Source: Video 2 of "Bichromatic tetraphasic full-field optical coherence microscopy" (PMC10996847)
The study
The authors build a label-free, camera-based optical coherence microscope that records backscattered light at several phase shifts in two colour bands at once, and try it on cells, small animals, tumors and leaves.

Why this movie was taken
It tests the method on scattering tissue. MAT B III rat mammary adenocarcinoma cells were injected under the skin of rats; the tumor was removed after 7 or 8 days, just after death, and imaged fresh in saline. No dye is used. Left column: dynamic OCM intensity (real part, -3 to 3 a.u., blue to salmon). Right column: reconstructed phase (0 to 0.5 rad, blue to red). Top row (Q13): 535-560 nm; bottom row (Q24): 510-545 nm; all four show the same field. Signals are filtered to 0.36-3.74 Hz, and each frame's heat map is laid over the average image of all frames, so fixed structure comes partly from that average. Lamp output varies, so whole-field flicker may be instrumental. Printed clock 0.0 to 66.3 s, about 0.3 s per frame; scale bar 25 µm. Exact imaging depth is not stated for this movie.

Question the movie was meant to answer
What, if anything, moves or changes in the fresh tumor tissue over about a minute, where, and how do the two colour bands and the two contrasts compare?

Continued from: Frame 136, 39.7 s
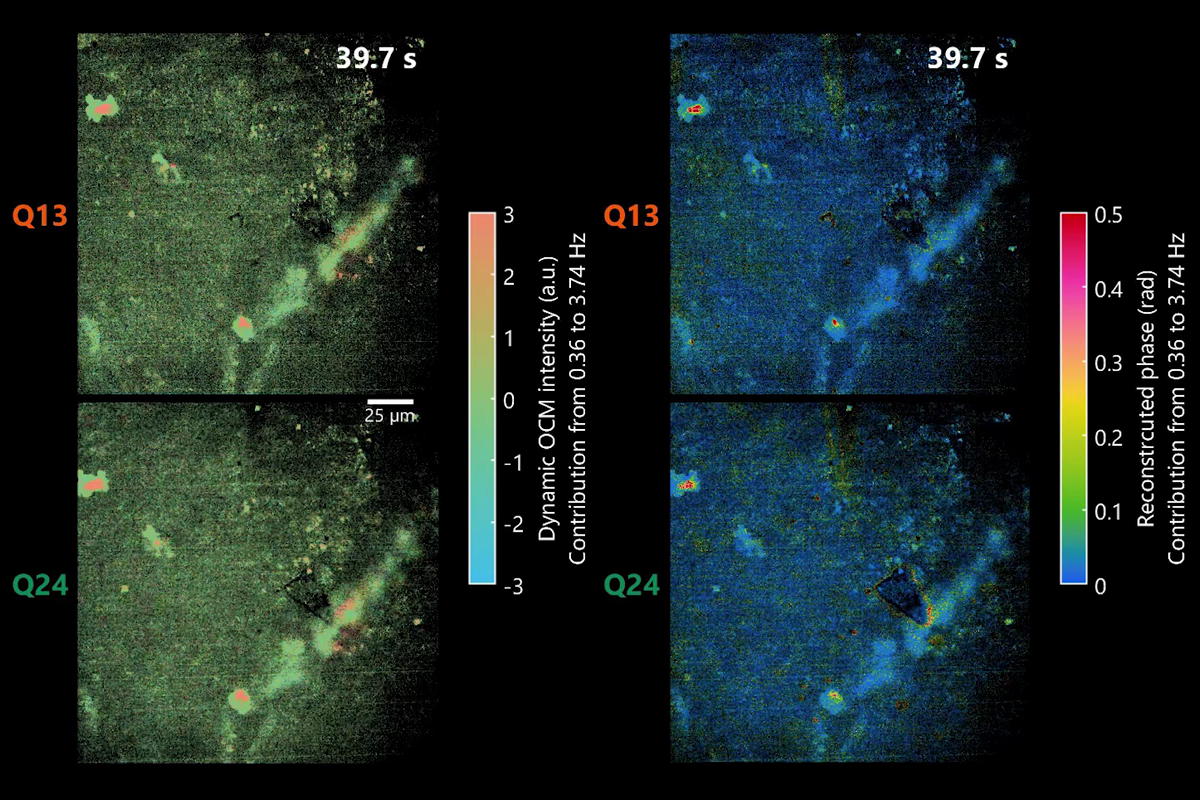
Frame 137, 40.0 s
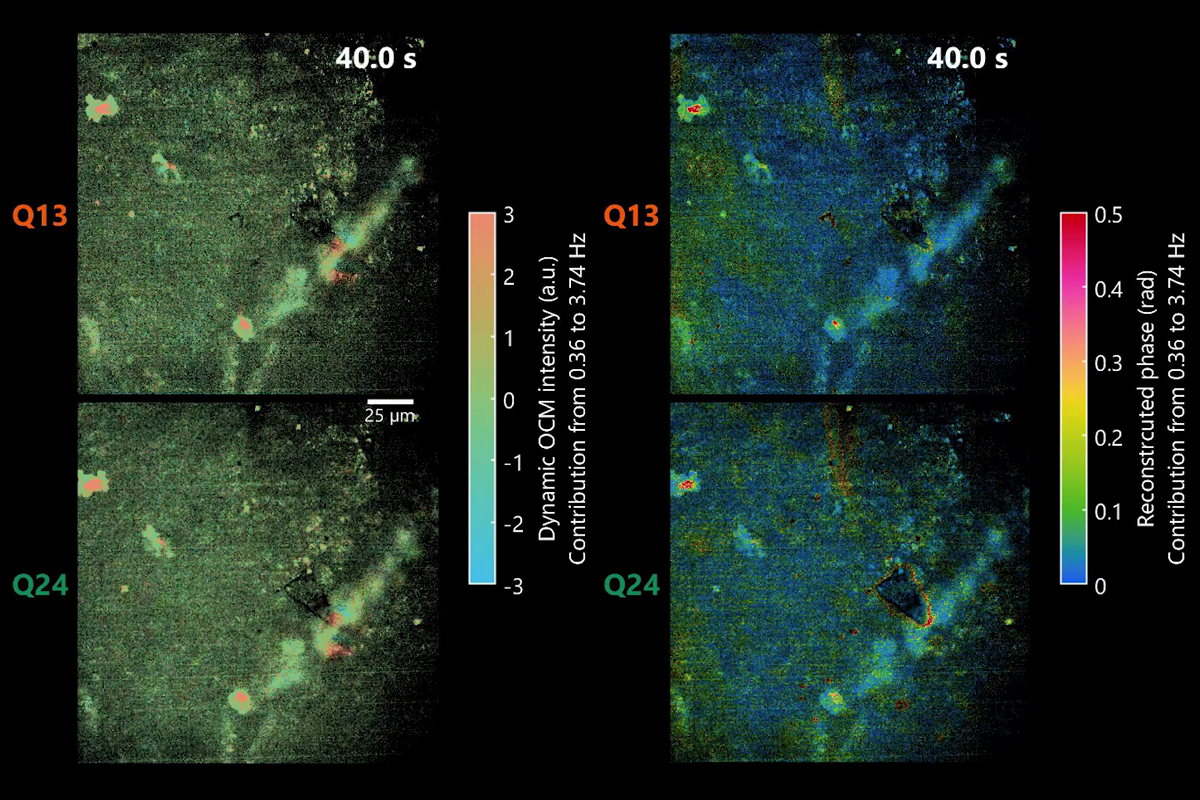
The strand's pulse and its companion both advance again. Within 0.3 s, in both bands, positive signal beside the dark gap moves about 10 µm closer to the fork and a negative segment takes its former place, as expected behind a moving scatterer. The patch on the strand's outer flank strengthens and moves about 5 µm the same way, while the lobe and branches stay near zero. Loose cells or debris creeping in fluid at roughly 20 to 40 µm/s would fit, and the step continues the steady advance of the previous seconds. This single step with a sign reversal could otherwise be a wall or fibre tilting in place.

The parenchyma's phase rises at the same time, most on the side away from the strand in Q13 and more patchily in Q24, with intensity near zero. This again suggests slight tissue shift or drift, which could contribute to the reversal. However, the active segment gains little phase, so the two are not simply matched. The fork body and far cluster keep their high-phase cores.

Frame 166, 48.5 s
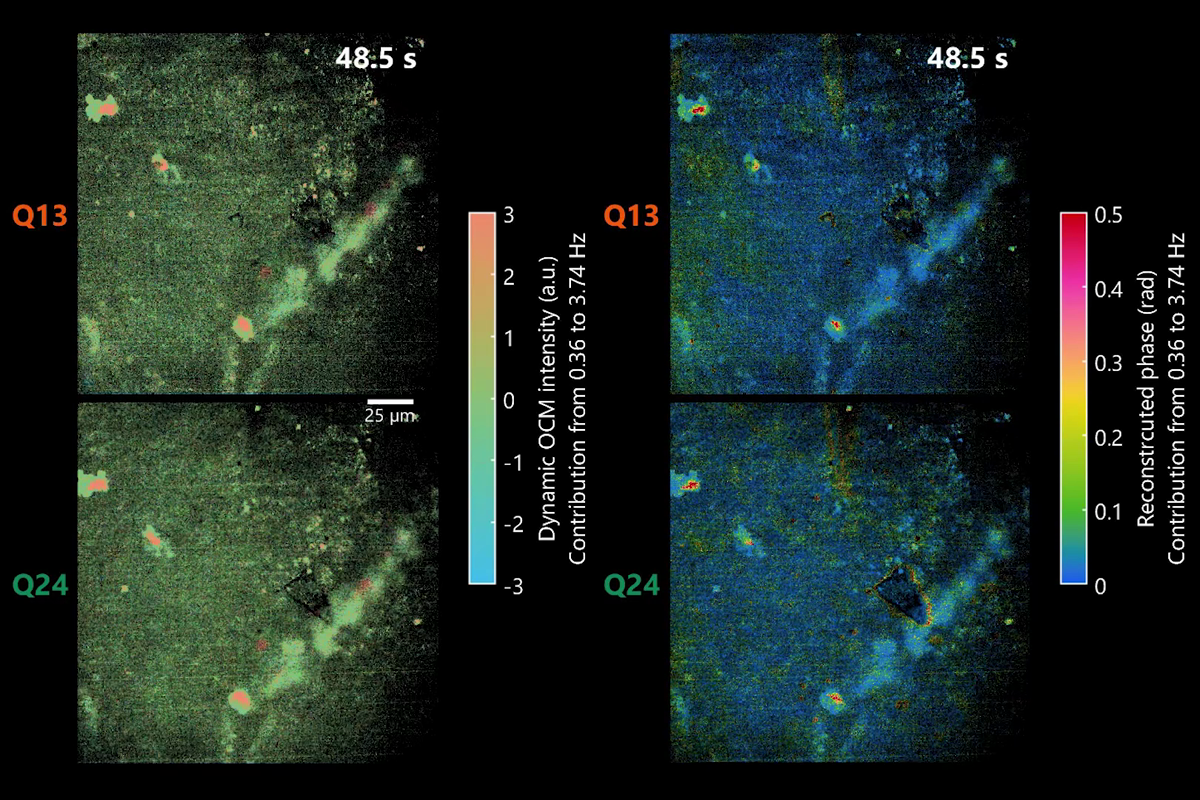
Two patches reach the end of the strand by separate routes. In both bands, the one inside moves from beside the dark gap through the lobe by 41.4 s to the fork body by 42.9 s, with signal in the inner branch at 43.2 s; it covers about 60 µm from 40.0 s at close to 20 µm/s. The one on the outer flank passes around the outside of the lobe by 41.4 s and enters the outer branch by 42.6 s, at about 16 µm/s. The outer branch therefore receives material that did not go through the fork. Loose cells or debris carried by fluid fit both; a single vessel or a tilting fibre does not explain the outer route.

The strand's intensity then stays near zero through 47.1 s while phase stays raised in the parenchyma and lobe, so that later lobe phase probably reflects tissue shift or drift and not flow. By 48.5 s the broad phase has dropped. The fork body and far cluster keep high-phase cores, and a small body within the parenchyma gains one, suggesting local rocking or internal motion. Another patch has started down the upper strand from 47.9 s, and a compact spot has appeared over the parenchyma beside the lobe.

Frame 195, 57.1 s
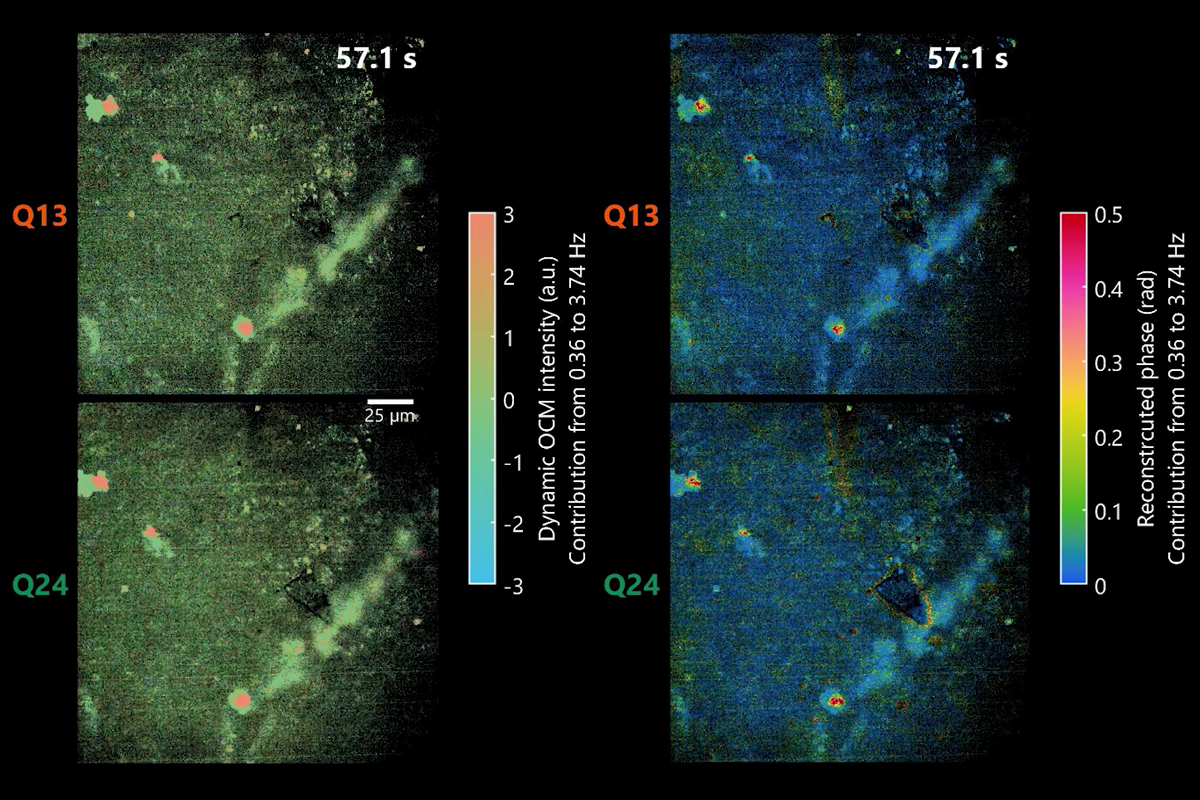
The strand's new patch completes another transit, after which movement there nearly stops. In both bands the patch in the upper strand at 48.8 s passes the dark gap by 50.3 s, crosses the lobe from 50.6 to 51.8 s and is next to the fork body by 52.4 s, about 80 µm on at 23 µm/s. The compact spot over the parenchyma beside the lobe moves roughly 25 µm toward the fork body between 48.5 and 49.7 s, at a similar speed but outside the strand. Loose cells or debris in a common current fit both. From 52.7 to 57.1 s I see only weak, stationary sign changes.

Parenchymal phase rises by 51.5 s, is highest near 55.3 s, mainly away from the strand, then collapses by 57.1 s. It produces no travelling patch, favouring tissue shift or drift over flow.

The fork body, far cluster and small parenchymal body keep compact high-phase cores after that collapse. The first two cores have shifted only about 2-3 µm since 48.5 s, but the small body's active spot has moved about 5 µm, to its tip. Rocking of loosely held bodies or internal motion could do this; because the structural image is an average, it cannot show whether the bodies themselves moved.

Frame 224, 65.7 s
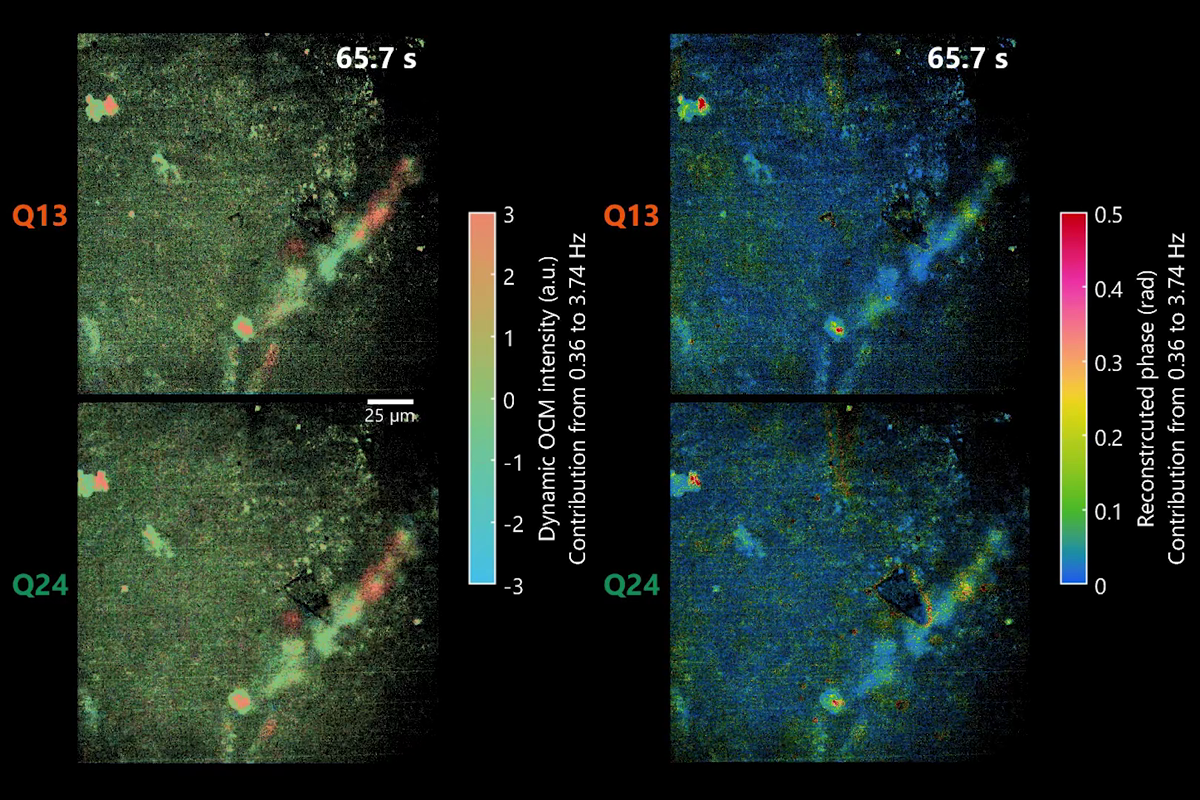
The strand becomes active again after several quiet seconds and carries another full transit. In both bands, a positive patch near the far end at 59.5 s lies in the upper half at 61.3 s, beside the dark gap at 62.8 s and just above the fork at 64.5 s, and signal is in the inner branch at 64.8 s and the outer branch by 65.4 s. It covered about 110 µm to the fork at roughly 20 µm/s. A second pulse enters behind it from about 64 s at a similar pace.

A compact patch meanwhile leaves the strand's inner flank: it is at the dark gap's edge at 63.6 s, crosses the gap's lower rim near 65 s and lies over parenchyma beside the lobe by 65.7 s, some 35 µm on at about 17 µm/s. Crossing the gap rim off the strand favours a cell or debris particle drifting in saline, though a side channel is possible, and similar drift could carry the strand's pulses.

Local phase rises with the pulse above the fork, whereas the broad parenchymal rises at 58.6 and 61.9 s neither start nor redirect a pulse. The fork body and far cluster stay active, each core displaced by a few micrometres from earlier. The small parenchymal body's core recurs until 62.8 s and is gone by 63.3 s, so its motion is intermittent.

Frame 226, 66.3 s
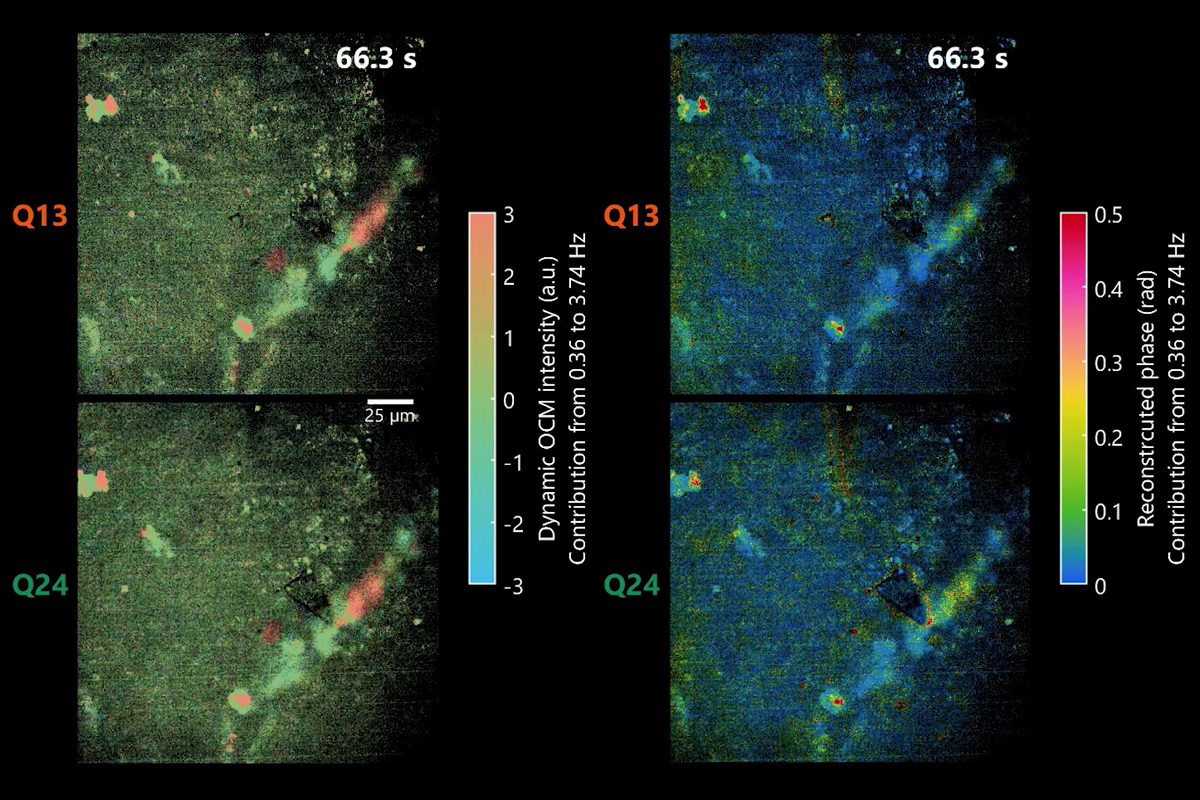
Material is probably being carried across the tissue both along the strand and just outside it. In both bands, the compact, roughly cell-sized patch beside the lobe keeps its form while moving about 13 µm over parenchyma in 0.6 s. The strand's second pulse advances 10 to 20 µm, so both travel forkward at roughly 20 to 30 µm/s while parenchymal phase stays low. The patch's coherent displacement off the strand favours a drifting cell or debris particle over a flexing fibre there. Its similar course and speed suggest one current of saline over the tissue driving both, though a vessel with a side channel remains possible.

The first pulse's signal fades from one branch, while a small positive spot appears in the other. Local phase follows the second pulse as the lobe quiets. The fork body and far cluster still fluctuate near where they were. Across the minute, the movie shows directed movement in and beside the strand, mostly toward the fork, local motion of a few bodies, and no resolved activity of individual parenchymal cells.

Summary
A fresh, non-perfused tumor keeps directed motion on the seconds scale, concentrated in and beside a branching strand, plus a few compact bodies. Opening sign bands at 0.0 s cover the whole field and fade within about a second, so they are probably filter start-up. From 1.8 s, positive patches, often with negative ones beside them, repeatedly travel toward the fork: at 1.8-4.7, 5.6-8.0, 8.0-9.5, 9.8-13.9, 17-21, 23.7-29.6 (several), 31-35, 36.7-43.2, 47.9-52.4 and 59.5-64.8 s, with another under way at 66.3 s. Some continue into a branch (13.9, 29.6, 43.2, 64.8 s). Most early pulses run at about 33-44 µm/s; after 31 s they run at about 19-23 µm/s. Faint bands move away from the fork at 14.8-16.3 s. Cell-sized patches also travel outside the strand, at 8.6-10.7, 38.2-42.3, 48.5-49.7 and 63.6-66.3 s, so the likeliest cause is loose cells or debris carried by fluid, either saline along the surface or draining vessels with leaks or side channels. Bodies at the fork and the tissue's far side fluctuate throughout. Parenchymal phase repeatedly rises and collapses across the field, probably from tissue shift or drift.

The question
Partly answered. The movie clearly shows where change concentrates: along the strand, beside it, and in the fork body and far cluster, which remain active at 39.7 s when the parenchyma is quiet. It shows direction and speed of the patches but not what they are, and resolves no activity of individual carcinoma cells. Both bands place intensity patches alike, although simultaneous recording means they share tissue motion. Signed intensity best reveals travelling patches. Phase marks high-phase cores and active segments, follows some strong pulses (9.8-11.0, 18-19, 64.2 s), and also rises with bulk disturbance. Phase changes along the strand largely agree between bands, but Q24 is higher and patchier at 14.5 s and saturates at the weakly scattering gap rim.

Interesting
1. Patches move forkward both inside and outside the strand, and the outer branch at 42.6 s is entered from outside. This favours a current of saline carrying detached cells over flow confined to one vessel. High confidence that something moves off the strand, moderate on its cause. Depth-resolved imaging with tracer beads and a vessel label, before and after stopping saline movement, would separate these.

2. Pulses recur after death without a regular rhythm, most are slower in the second half, and one episode runs backward. Relaxing tissue pressure or settling saline could run down this way. Moderate confidence in the slowing, low in cause. Longer recordings, and fixed tissue in the same bath, would test it.

3. The far cluster's high-phase core moves steadily about 10 µm over the minute in both bands, and a small parenchymal body's active spot shifts about 5 µm to its tip between 48.5 and 57.1 s. This could be slow drift or turning of loosely held cells, or organelle motion, which is linked to such contrast in living cells [PMC7429964]. Outlines come from an average, so they cannot decide. Low confidence in organelle motion. Viability dye, ATP depletion and fixation would test it.

